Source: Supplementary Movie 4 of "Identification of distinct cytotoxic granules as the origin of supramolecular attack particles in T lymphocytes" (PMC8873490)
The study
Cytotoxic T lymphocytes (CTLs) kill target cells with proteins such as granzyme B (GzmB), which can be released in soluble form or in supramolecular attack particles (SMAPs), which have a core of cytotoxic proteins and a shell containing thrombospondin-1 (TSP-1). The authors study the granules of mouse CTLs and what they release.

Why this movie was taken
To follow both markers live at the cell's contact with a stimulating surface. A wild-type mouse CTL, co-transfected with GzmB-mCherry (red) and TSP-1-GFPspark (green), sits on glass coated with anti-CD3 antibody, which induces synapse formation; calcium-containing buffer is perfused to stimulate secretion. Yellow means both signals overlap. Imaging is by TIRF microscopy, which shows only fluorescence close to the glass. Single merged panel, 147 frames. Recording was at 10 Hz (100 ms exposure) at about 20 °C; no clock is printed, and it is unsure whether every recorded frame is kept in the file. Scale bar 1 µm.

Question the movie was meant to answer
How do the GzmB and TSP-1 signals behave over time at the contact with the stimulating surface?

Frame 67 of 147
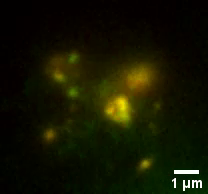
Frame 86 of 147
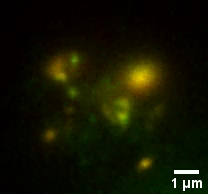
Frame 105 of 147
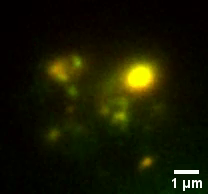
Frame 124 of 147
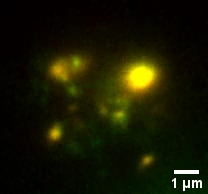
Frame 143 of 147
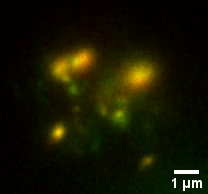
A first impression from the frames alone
One release yields both dispersing cargo and a long-lived punctum holding GzmB and TSP-1. Frames: the saturated central body collapses by frame 67 to a lumpy residue about 1 µm across. Most of that fades by about frame 76-86, yet the lower punctum keeps both markers and nearly its position to the end (about 8 s at 10 Hz if every frame was kept). Established: SMAPs have a cytotoxic core and a TSP-1-containing shell, and multicore granules are reported to leave particles at the synapse. Inference: one fusion may deliver a fast soluble pulse plus a slow particulate dose. An unfused granule in the original cluster would look similar.

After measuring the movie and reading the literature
Lasting granzyme speck partly predates the pictured release
In one killer T cell, a granule release leaves specks carrying both marker proteins, as the source paper already reports, but the green (TSP-1) signal of the longest-lasting speck was already at that spot for about two seconds before the release, so this one example cannot show that a single release made it.

What cannot be tested comes first. Nothing in this movie shows whether the lasting punctum is outside the cell: there is no membrane label, quencher, pH step or cell removal. Everything below rests on one release in one cell.

When a killer T cell granule fuses, some cargo disperses and some can stay as particles. The first reader proposed that one fusion here did both and left a lower punctum holding granzyme B and TSP-1 for 8 seconds.

The release is real. Green spreads at frame 65 and red at 66, and by 67 nothing in the residue is saturated. The colour order is probably acquisition timing, since another event shows the same lead. The residue does not mostly vanish: it falls about 30% in green and 44% in red by frame 76, then is nearly flat. The lower punctum persists to frame 147 in both colours and drifts about a quarter of a micrometre, while an upper one fades.

The attribution to that release is weaker than stated. Green signal was already at the site. A separate green maximum is found in 13 of 23 frames before release, and in 15 of 15 frames green exceeds the glare measured at equal distance on two other sides of the body. A kymograph band runs from about frame 40 across the flash.

Several measurements limit this correction. Red is a separate maximum in only 4 of 23 earlier frames. Fitted red about doubles across the release and green rises by a third, so cargo was added or revealed. A brighter neighbouring punctum seen in 21 of 23 earlier frames is almost never found afterwards. I therefore put 75% on part of the green signal being older than frame 65, but only 40% on most of the granzyme being older. The earlier loss of the lower lobe, frames 38-40, is not shown to be a fusion: it lacked a footprint-wide cloud and gave almost no rise outside the lobe.

The paper already reports the core finding. Its text describes partial dissipation with persisting puncta read as SMAPs and, for this movie, clustered puncta with both markers. Figure 7d shows this very event, with signal below the body in its 'before' inset; Figure 8 draws the model. Figure 5 shows secreted two-marker particles only in fixed samples. Later work shows particle-depositing releases and two-marker particles on bilayers. What remains is a caution about one example: some signal in the cluster attributed to a single granule was there beforehand.

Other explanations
A) All of the punctum came from the frame-65 release (first reader). For: red about doubles, a separate red maximum is mostly seen after, and the neighbour at (117,116) disappears, so the residue was remade. Against: green above glare at the same place in 15 of 15 frames before. About 25%. 
B) Unfused granule in the cluster. For: no membrane, quencher or pH test; slow drift and stable red fit it. Against: no flash of its own by frame 147, weak because granules can dwell at the membrane through a recording (PMC4546685). About 20%, overlapping with the others. 
C) Membrane-retained or incompletely released cargo, or vesicles, rather than SMAPs. Untested; about 15%. 
D) Artefact. Saturation hides structure under the body before frame 67, and green leads red by one frame in a second event too (33 then 34), so the colour order of the halo is probably sequential acquisition. The late puncta are unsaturated, so artefact is under 5% for them. 
E) The lower-lobe loss at frames 38-40 was withdrawal, not fusion. Measured against fusion: no footprint-wide cloud (annulus 47.5/42.7 to 43.4/39.1 at f38), almost no rise in the ring outside the lobe (green 34.6 to 36.2, red 23.0 to 22.9), loss over about three frames. For fusion: one local rise (69/61 to 84/81 at f38). Open, leaning to 'not shown to be a fusion'.

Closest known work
Nearest: PMC8873490 (source, opened), same event and same reading. Left as new: only that green signal at the lower punctum's site precedes the pictured release, and that the punctum lasts 8 s in the movie file (n = 1). 
PMC13035909 (2026, passages opened): TIRFM at 10 Hz of CTL granules, particle-depositing (MCG) or diffusive (SCG), with IFNg-mCherry and GzmB; same kind of deposition, other cargo pair. 
PMC11831147 (2025, passages opened): GzmB-mCherry and TSP-1-GFPSpark colocalise in particles left on bilayers after cells are washed off; endpoint, no live release. 
PMC7375811 (2020, passages opened): CTL fusions with diffusing GzmB-mTFP; Syb2-mRFP stays at the membrane; no TSP-1. 
PMC4546685 (2015, passages opened): fusion = one-frame loss plus cloud; non-fusing granules can dwell through a recording. 
PMC7519227 (2020, passages opened): NK cells secrete SMAPs and vesicles; fixed secretions.

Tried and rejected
Green before red as TSP-1 leaving before GzmB: rejected, same one-frame lead at 33-34. Repeated or spliced frames: none. 'The spot before release is only glare': rejected for green by the equal-distance control, weaker for red. 'The punctum is simply carried over unchanged': not supported, because fitted red about doubles and the neighbour disappears. Lower-lobe loss as a shown fusion: not supported. The late two-peak fit values (f100-147) are not used as decay, since the rows are fixed while the punctum drifts out of them. Three reference puncta were tracked from wrong or empty starting points, so there is no bleaching reference. A first tracker pinned to its window edge was discarded. Movie 3 flash values confirm flashes only; every-other-frame decoding and saturation prevent decay rates. One search for repeated release at one site gave no title stating it; not proof of absence.

